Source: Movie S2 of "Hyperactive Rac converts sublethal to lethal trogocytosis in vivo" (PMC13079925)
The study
The authors express constitutively active Rac (RacG12V) in border cells, a small group of normally migratory somatic follicle cells in the fly egg chamber, and use live and fixed imaging to examine how these cells interact with the much larger germline nurse cells beside them.

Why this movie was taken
It is the RacG12V condition; a companion movie shows control border cells expressing UAS-LacZ. slboGal4 drives UAS-RacG12V in border cells. Border cell membranes are green (slbo4X-PH-EGFP, a membrane-binding PH domain fused to EGFP). Nurse cell membranes are magenta (UMAT-Lyn-TdTomato, a membrane-targeted red protein expressed only in the germline). Cell interiors and any unlabelled cells appear dark. One panel; each frame is a single z-slice, so structures can move in or out of focus. Frames are 3 min apart; the printed clock runs from 0 to 90 min. Scale bar 20 µm. The exact egg chamber stage is not given for this movie.

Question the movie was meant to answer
When border cells express active Rac, how do the border cell and nurse cell membranes behave over time, and where is the nurse cell label found relative to the border cells?

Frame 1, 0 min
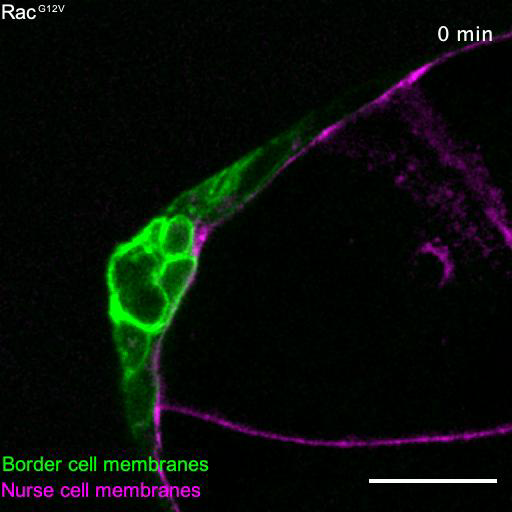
Border cells are a small group of somatic follicle cells at the anterior tip of the egg chamber. In normal development, they detach from the epithelium and squeeze between the giant germline nurse cells toward the oocyte. Guidance receptors activate Rac mainly at the front, where Arp2/3-driven actin pushes out a protrusion that grips nurse cell membrane through E-cadherin. RacG12V cannot hydrolyse GTP, so Rac stays active without local guidance. Earlier work showed that this blocks migration (PMC9858088). Because Rac also drives the actin cups of phagocytosis, the experiment can ask whether these cells disturb or take up their neighbours' membrane. Separate somatic and germline labels make any transfer traceable.

At the start, the cluster still sits within the anterior epithelium, flanked by thin follicle cells with weaker PH-EGFP, and no long protrusion enters the germline in this slice. Border cell membranes outline one large compartment and several smaller ones; a single slice cannot say whether each is a whole cell or an internal vacuole. Lyn-TdTomato mostly follows the nurse cell surface, but it thickens into a pocket against the cluster's upper, germline-facing corner, so the nurse cell is probably already deformed or folded there. The bright border cell outlines contain no clear nurse cell label yet, but a faint Lyn-TdTomato spot about 1 µm across already lies in the weakly labelled somatic cell just below them, about 3 µm from the nurse cell surface. Control LacZ border cells in the companion movie carry many such small puncta, so a punctum alone would not mark an effect of active Rac.

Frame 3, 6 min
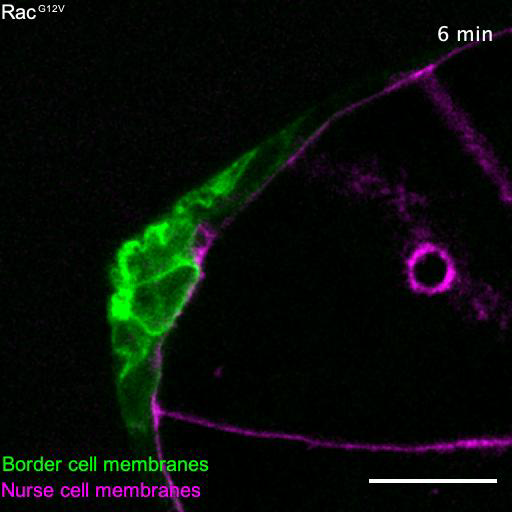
The nurse cell surface beside the cluster's upper corner is looped or folded: the earlier Lyn-TdTomato pocket opens by 3 min into a small outline around a dark centre, still there at 6 min. It may be a nurse cell bleb or fold drawn toward the border cells, but it remains outside their bright outlines, so uptake is not shown.

The border cells now present crumpled, ruffle-like PH-EGFP membrane on their outer side, where the large compartment first became lobed and then vanished, while the compartment facing the germline looks larger. Unrestrained Rac, driving branched actin all around the cortex, could produce such folding without directed advance; the cluster has not moved inward.

Some of this change is probably a shift in focus. Deeper in the germline, an arc completes into a ring about 7 µm across within an obliquely cut nurse cell boundary, most likely a ring canal, the stable bridge joining sister nurse cells, entering the slice rather than forming.

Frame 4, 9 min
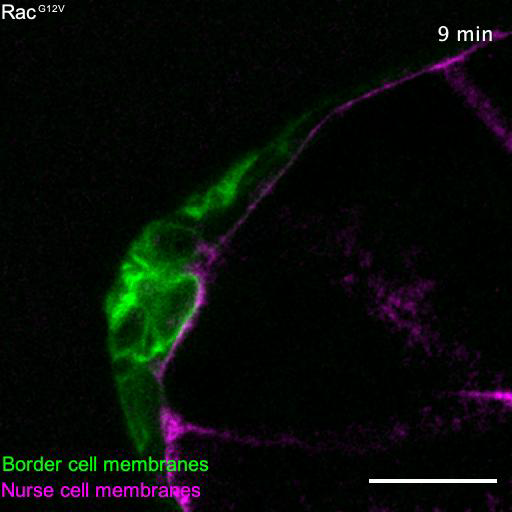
The border cells and the nurse cell stay tightly pressed together, and the cluster still has not left the epithelium. The optical slice has clearly moved: the ring canal is gone and the nearby nurse-nurse boundaries have blurred or shifted, which fits the earlier reading that the ring entered the slice rather than formed. The extra compartments now seen in the cluster, and the less crumpled PH-EGFP on its outer side, could therefore be a different level of the same cells, with some real ruffling mixed in.

Lyn-TdTomato runs as a thicker, continuous band around the germline-facing border cell, so the nurse cell surface follows that cell's contour closely, probably through E-cadherin adhesion. At the upper corner the small loop has given way to ragged nurse cell membrane wedged between two border cell compartments. The nurse cell surface is still irregular there, but this does not show that the loop was engulfed. Faint Lyn-TdTomato specks inside the cluster are too weak to count as uptake.

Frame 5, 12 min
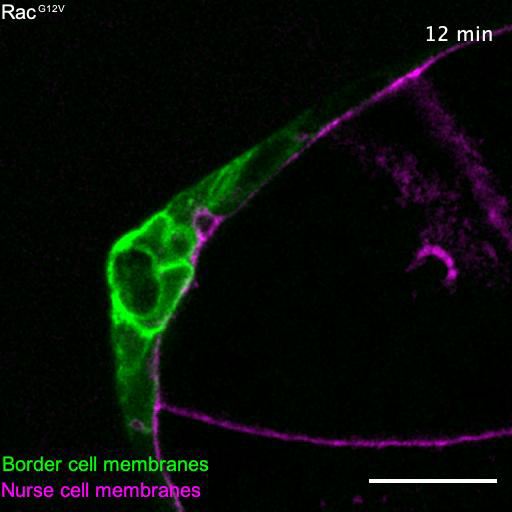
The nurse cell keeps a small looped extension at the cluster's upper corner. With the slice sharp again, Lyn-TdTomato outlines a dark-centred ring about 3 to 4 µm across, joined to the nurse cell surface, so the ragged membrane at 9 min was probably this structure or a similar fold cut at another level. It remains outside the bright border cell outlines.

A second Lyn-TdTomato ring, about 2 µm across, lies within the weakly labelled follicle cell below the cluster, apart from the nurse cell surface in this slice. It could be germline membrane taken up by that cell, or the cross-section of a nurse cell finger still connected out of plane.

The border cells again show a large oval compartment, partly wrapped by the germline-facing one. Its return within 3 min, as part of a ring canal reappears, favours refocusing over rebuilding. Its interior is darker than its neighbours' and lacks a clear Lyn-TdTomato rim, so it could be a vacuole or a non-expressing polar cell, but is not evident nurse cell cargo.

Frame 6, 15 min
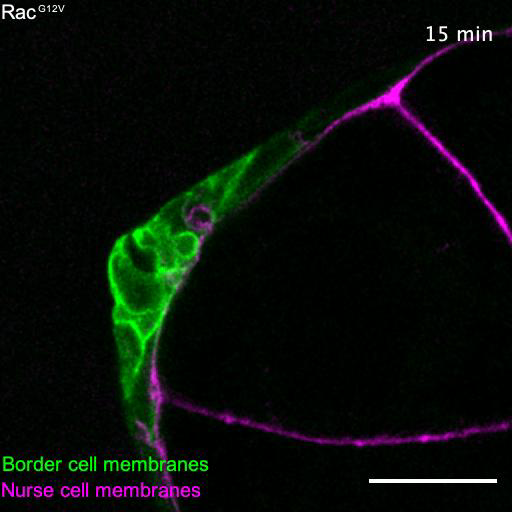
The nurse cell sends small extensions into the somatic layer at several places, and this level of focus shows better how they connect. Beside the cluster's upper corner, the Lyn-TdTomato ring, now about 4 µm across, lies slightly farther into the PH-EGFP-labelled tissue but stays joined to the nurse cell surface by a short neck. It therefore still looks like a nurse cell bleb or finger pressed into neighbouring cells, not a detached, engulfed piece.

Below the cluster, the separate ring seen at 12 min is replaced by a streak reaching the nurse cell surface, which favours a connected finger over uptake. A small hook farther along the upper follicle layer suggests such extensions are not confined to the brightest border cells; the weakly labelled cells may also express some RacG12V.

Within the cluster, border cells show a bright-rimmed round compartment without a Lyn-TdTomato rim. A diffuse patch of both labels at the germline-facing edge could be interleaved membranes. Sharpened nurse-nurse boundaries reveal another focus shift, so the rearranged compartments cannot be read as remodelling alone.

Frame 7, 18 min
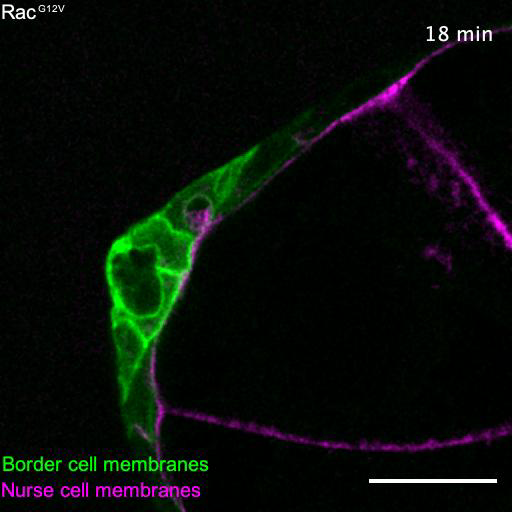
The nurse cell still pushes a rounded extension, now about 4 to 5 µm across, into the somatic layer at the cluster's upper corner. Its dark-centred outer part has a thin rim where Lyn-TdTomato and PH-EGFP overlap, so somatic membrane probably lies closely around it, as in a cup. At its base, a clump of Lyn-TdTomato joins the nurse cell surface, perhaps a folded neck. This arrangement could precede engulfment, but the connection means that uptake is still not shown. The hook along the upper layer and the streak below the cluster also persist, so these extensions last for minutes.

The border cells remain in the epithelium. The small round compartment from 15 min is gone, replaced by a broad, lobed cell profile, while the large compartment looks darker and more fully outlined. One upper nurse-nurse boundary has blurred, so refocusing probably explains much of this. Within the bright cluster, most Lyn-TdTomato is only a faint haze, but a small speck stands out in the germline-facing wedge at its lower end, about 2 µm from the nurse cell surface. It could be a small internalised punctum or the tip of a fold.

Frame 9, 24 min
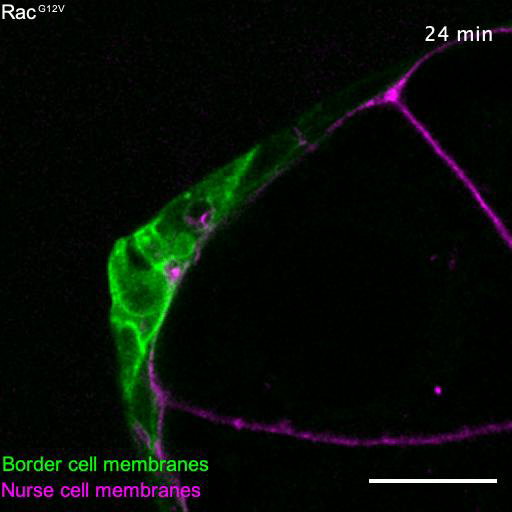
The border cells now hold nurse cell membrane in a pocket on their germline-facing side, the closest this movie has come to showing uptake. At 21 min a diffuse patch of both labels appears just beneath the junction between two border cell compartments. By 24 min a bright Lyn-TdTomato spot about 2 µm across sits there, within a faint rim of mixed label about 3 µm wide. Unrestrained Rac could be driving border cell membrane around a nurse cell finger, or pinching part of it off. The pocket still abuts the nurse cell surface, so an attached finger seen end-on fits equally well.

A separate, much fainter speck is clearer inside the wedge-shaped border cell profile at the cluster's lower end, almost 4 µm from the nurse cell surface at 24 min. It is more plausibly internalised, like the puncta inside control border cells in the companion movie.

The older extension at the upper corner persists, but its basal clump has thinned to a bright curved fragment and its rim is patchier. It could be folding or being re-cut by the slice.

The border cells' lobed profile now appears as smaller round compartments, while PH-EGFP haze fills much of the large one. The upper nurse-nurse boundary has sharpened, so refocusing contributes to these changes.

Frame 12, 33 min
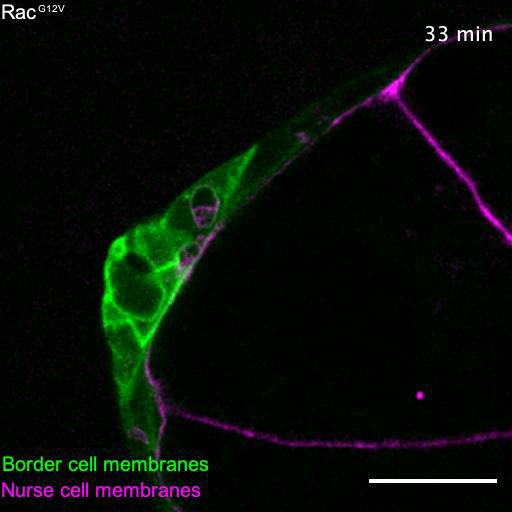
Nurse cell membrane now lies inside the somatic layer as compartments within compartments, the strongest hint of engulfment so far. At the cluster's upper corner, the extension's patchy rim becomes a nearly continuous oval about 4 by 7 µm, with Lyn-TdTomato partitions dividing its germline-side half by 27 min and persisting to 33 min. No neck is obvious at 33 min, so it may have pinched off into a phagosome-like vacuole, but a connection out of plane remains possible. The partitions could be several ingested pieces or a folded finger.

The germline-facing pocket's solid spot opens into a ring about 3 µm across, with a tiny ring beside it, still touching the nurse cell. Below the cluster, the streak becomes a small closed profile apart from the nurse cell surface, weakening my earlier preference for an attached finger.

Nurse cell boundaries stay comparatively steady, so refocusing is a less complete explanation here. The border cells remain in the epithelium.

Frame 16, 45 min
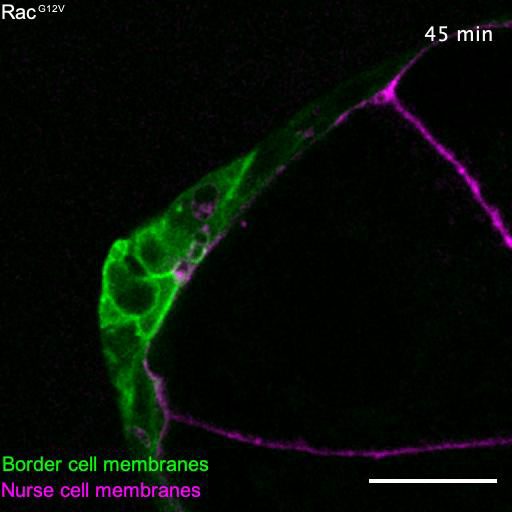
The border cells seem to be handling nurse cell membrane at several sites at once, with engulfment now likelier than a single persistent finger. In the germline-facing pocket, the mixed-label ring is sharp at 39 min, then its dark lumen shrinks and Lyn-TdTomato concentrates into a spot at the border cell junction by 45 min. Two new rings, each 2 to 3 µm across and richer in PH-EGFP, line up beside it along the nurse cell surface. They could be fresh Rac-driven cups or newly closed vesicles, though fingers cut across would look similar.

The upper-corner oval shows no continuous neck, and at 36 min a gap of about 2 µm separates its base from the nurse cell surface, which favours detachment. From 39 min, however, a small Lyn-TdTomato spot lies in that gap, and by 45 min it and the two rings form a chain between the oval and the junction pocket, so a neck breaking into beads is also possible. The oval's partitions give way to an irregular Lyn-TdTomato clump, perhaps cargo collapsing. Its rim carries little PH-EGFP; in other phagocytes PI(4,5)P2 leaves the membrane once a phagosome seals (PMC10399989), so a sealed compartment could look like this if this PH domain reads that lipid.

The profile below the cluster also persists. The border cells' large compartment stays free of a Lyn-TdTomato rim, and the cluster has not advanced.

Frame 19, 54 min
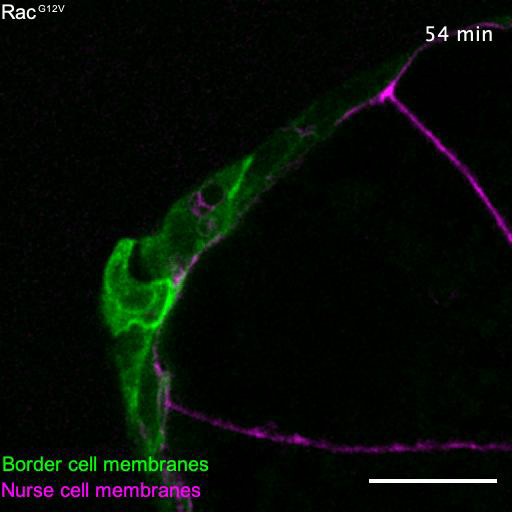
The border cells and their labelled neighbours keep nurse cell membrane inside the somatic layer, and its compartments are being reorganised, which further favours uptake. Of the two PH-EGFP-rich rings, the lower is lost after 48 min. The upper probably persists as a ring about 3 µm across, with Lyn-TdTomato inside and weaker PH-EGFP on its rim. Closure and loss of the PH domain's lipid could explain that, but the brief PH-EGFP bright spot at 48 min is not proof of a closing cup.

The upper-corner oval still has no clear neck; it now reads as a dark vacuole beside branched Lyn-TdTomato, so membrane and fluid may be separating. The junction spot flattens against the nurse cell, so some label there is probably surface folding.

Below the cluster, beside the nurse-nurse junction, the single nurse cell contour splits by 51 to 54 min into two Lyn-TdTomato sheets about 1 µm apart, with PH-EGFP along them. A labelled somatic process may be pushing into or over a nurse cell fold there, or the fold may simply be doubled at this level.

The cluster stays put. Its large compartment narrows within a rim of PH-EGFP haze, so it could be a nucleus, a possibility I omitted earlier. A neighbouring space free of both labels widens into a crescent, perhaps a non-expressing cell or a gap; a focus shift may contribute.

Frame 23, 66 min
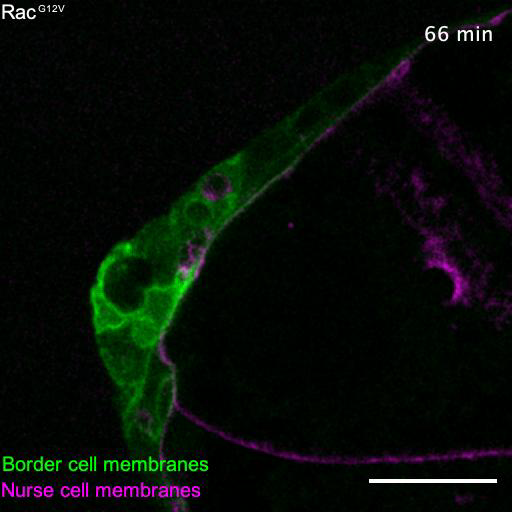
Border cells show a larger patch of nurse cell membrane inside one of their brightest outlines. Between 57 and 63 min a faint Lyn-TdTomato patch, ring-like at 60 min, sits within the germline-facing border cell, about 5 µm from the nurse cell surface. This supports uptake, though a finger entering from another plane is not excluded.

At the border cell junction, the flattened label swells by 60 min into a rounded pocket about 3 to 4 µm wide, then condenses at its base, so it was more than the surface folding I suggested. The upper-corner cargo also compacts into a bright spot beside a dark lumen by 63 min, when its compartment stands clear of the nurse cell surface, perhaps membrane collapsing inside a phagosome.

Below the cluster, the labelled somatic tissue is thickening toward the germline, from about 7 to 8 µm at 54 min to 9 µm at 60 min, with the doubled nurse cell sheets along its inner face. Spreading somatic processes or a retreating nurse cell could produce this.

By 66 min the slice has jumped: a sharp upper nurse-nurse boundary becomes oblique sheets. A Lyn-TdTomato-rimmed vacuole still occupies the place where the upper-corner compartment lay at 63 min, so that compartment probably extends through both levels. Next to it are a vacuole rimmed mainly by PH-EGFP and ragged mixed membrane. The label-free crescent is replaced by a round compartment, more likely a vacuole or non-expressing cell than a widening gap.

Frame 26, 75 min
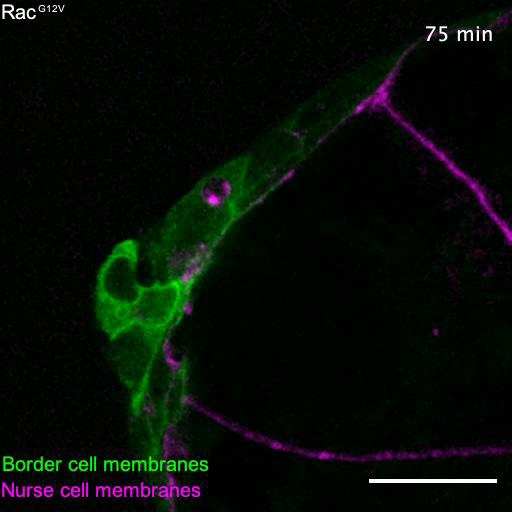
The labelled somatic cell above the cluster now holds what is best read as ingested nurse cell membrane. Its round vacuole, about 4 to 5 µm across, keeps its Lyn-TdTomato throughout, and by 75 min much of it is a bright spot on the germline-facing side of a dark lumen. No neck appears, even as the slice jumps after 72 min and oblique nurse cell sheets sharpen into one boundary. Staying round and separate across two depths argues against a thin finger. It keeps the position of the upper-corner vacuole to within about 1 µm between frames, so it is probably the same compartment, with cargo already condensed; the apparent brightening at 75 min comes partly from better focus.

Mixed membrane persists at the border cell junction. Below it, the nurse cell surface curls into a Lyn-TdTomato hook around a dark pocket, perhaps another early cup, or just a fold at this level. Beside the hook, the labelled somatic layer is now about 11 µm thick, and the two membrane sheets on its inner face stand about 2 µm apart. The thickening persists on both sides of the focus jump, so the somatic tissue probably really encroaches on the germline, or the nurse cell draws back.

The label-free crescent reappears beside a smaller, bright-rimmed border cell compartment. It was therefore probably out of plane rather than replaced, as I suggested at 66 min. The cluster remains in the epithelium.

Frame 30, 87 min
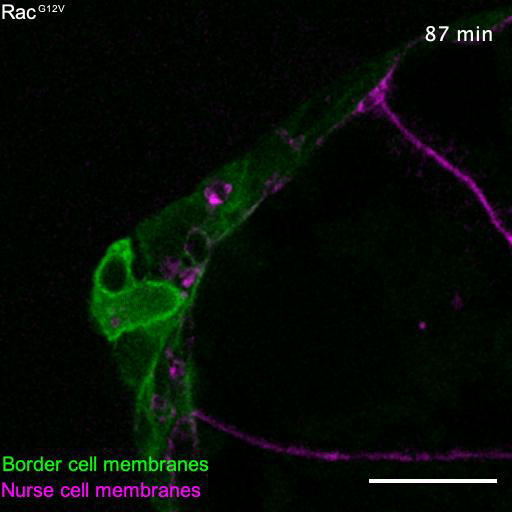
Several somatic cells now hold nurse cell membrane in separate compartments, including one of the brightest border cells. A Lyn-TdTomato spot 1 to 2 µm across appears inside that cell by 78 min, lies nearly 3 µm closer to its outer side at 81 min, and then hardly moves through 87 min, well away from the nurse cell surface. Its persistence is better evidence of internalised cargo than the earlier faint patch, although out-of-plane continuity is not excluded. Control border cells in the companion movie carry similar small puncta, so this spot need not depend on active Rac.

Below the junction, the hook closes into a ring by 78 min, then compacts into a clump. A PH-EGFP sheet now lies on its germline side, so somatic membrane flanks this nurse cell label on both sides. That order supports an engulfment cup closing and its cargo collapsing, more than the simple fold I allowed, though focus may contribute. The labelled layer here is about 12 µm thick, and the nurse-nurse boundary now meets it several micrometres farther into the germline.

Beside the junction, thin mixed-label rings appear at 81 min, and one is about 4 to 5 µm across by 84 min. This could be a swelling or fusing vacuole, or a larger one entering focus; at 87 min it still touches the nurse cell surface.

The phagosome-like vacuole above persists, while the cluster has not advanced.

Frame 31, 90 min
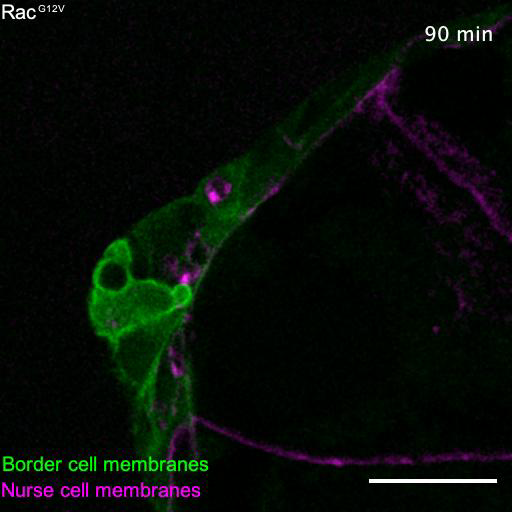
The border cells end the movie still remodelling the surface they share with the nurse cell. A PH-EGFP-rich ring about 3 µm across appears at the germline-facing tip of the bright border cell, beside a compact Lyn-TdTomato spot. It could be a Rac-driven ruffle or cup curling closed, but it holds no clear nurse cell label, so it may be empty or a bleb. The upper nurse-nurse boundary now spreads into speckled sheets, so the slice has shifted and may have revealed the ring.

The mixed-label ring near the junction becomes ragged, and the clump below it reads as an elongated loop, which weakens my reading at 87 min of cargo collapsing there. The loop is still bounded on its germline side by a PH-EGFP-labelled sheet, so it remains enclosed within the somatic contour in this slice.

The vacuole above keeps its bright cargo, and the spot inside the bright border cell remains. Over 90 min the cluster never left the epithelium, but the labelled somatic layer below it thickened from about 7 to 12 µm toward the germline, while nurse cell membrane recurred within and between the somatic cells. Engulfment is the likeliest explanation, although single slices cannot prove detachment.

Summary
Border cells normally use Rac, activated locally by guidance receptors, to extend a leading protrusion between nurse cells. RacG12V is active without that guidance, and this cluster stayed in the anterior epithelium for all 90 min. Its activity was at the nurse cell interface instead.

At 0 min the nurse cell surface was mostly smooth, with one pocket at the cluster's corner. From 12 to 18 min a looped nurse cell extension pressed into the somatic layer, still attached. By 33 min it was an oval compartment with internal Lyn-TdTomato partitions and no obvious neck, while smaller rings formed at the germline-facing junction. From 39 to 63 min several compartments changed shape, and by 63 min the oval's label had condensed to a bright spot beside a dark lumen. From 66 to 90 min a round vacuole in the same place, probably the same compartment, kept its cargo in a weakly labelled somatic cell, and from 78 min a small spot persisted inside a bright border cell. Below the cluster, the labelled somatic layer thickened from about 7 µm until mid-movie to about 12 µm, displacing the nurse cell surface by 4 to 5 µm.

The likeliest process is Rac-driven, actin-based engulfment of pieces of nurse cell. No marker here reports actin or nurse cell viability, and focus shifts account for some of the apparent remodelling.

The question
Partly answered. The border cell membranes kept changing shape without advancing, and the nurse cell surface beside them became looped and ragged. Nurse cell label was found along the shared surface, in pockets between somatic cells (12, 33 and 90 min), in vacuole-like compartments of neighbouring weakly labelled cells (33–90 min), and as small spots within bright border cells (faintly at 18–24 min, then 57–63 and 78–90 min).

This supports uptake of nurse cell membrane. It does not prove detachment, because single slices cannot exclude a connection out of plane, and no complete closure was followed unambiguously. In the companion LacZ movie, migrating border cells also carry many nurse cell puncta, mostly 1 to 2.5 µm across. Uptake of small pieces is therefore probably normal. What distinguishes this movie is the failure to leave, the 4 to 6 µm vacuoles with nurse cell membrane inside, and the thickening somatic layer. With one egg chamber each, assigning these differences to active Rac needs more examples.

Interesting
1. The largest cargo lies in weakly labelled neighbours rather than the brightest border cells. These cells may express low RacG12V, or may be induced to engulf by the cluster; follicle cells are known to engulf dying germline using Draper (PMC5712531). Location fairly sure; cause unknown. Test with mosaic RacG12V clones carrying a lineage marker, and Draper knockdown.

2. In the upper vacuole, Lyn-TdTomato goes from rims and partitions (33 min) to a bright spot beside a dark lumen (63–90 min). The spot stays bright while the nurse-nurse boundary fades by about half, which could be phagosome maturation and cargo collapse. Moderately sure: the vacuole can be followed by position, but its brightness jumps with focus. Test with z-stacks, Rab7 and LysoTracker in the same egg chamber.

3. Below the cluster, the nurse cell contour doubles from 51 min, and by 78–90 min a PH-EGFP sheet lies on the germline side of a Lyn-TdTomato hook. Somatic processes may be spreading over and enclosing nurse cell folds, or the nurse cell may be retreating and leaving folds behind. Thickening fairly sure, because it persists across focus jumps; mechanism unknown. Lyn-TdTomato along the cluster also dims, but nurse-nurse boundaries lose 40 to 50% too and the control fades as well, so bleaching can explain most of that and surface depletion is not shown. Test with volumetric imaging, electron microscopy and a germline membrane-integrity assay.

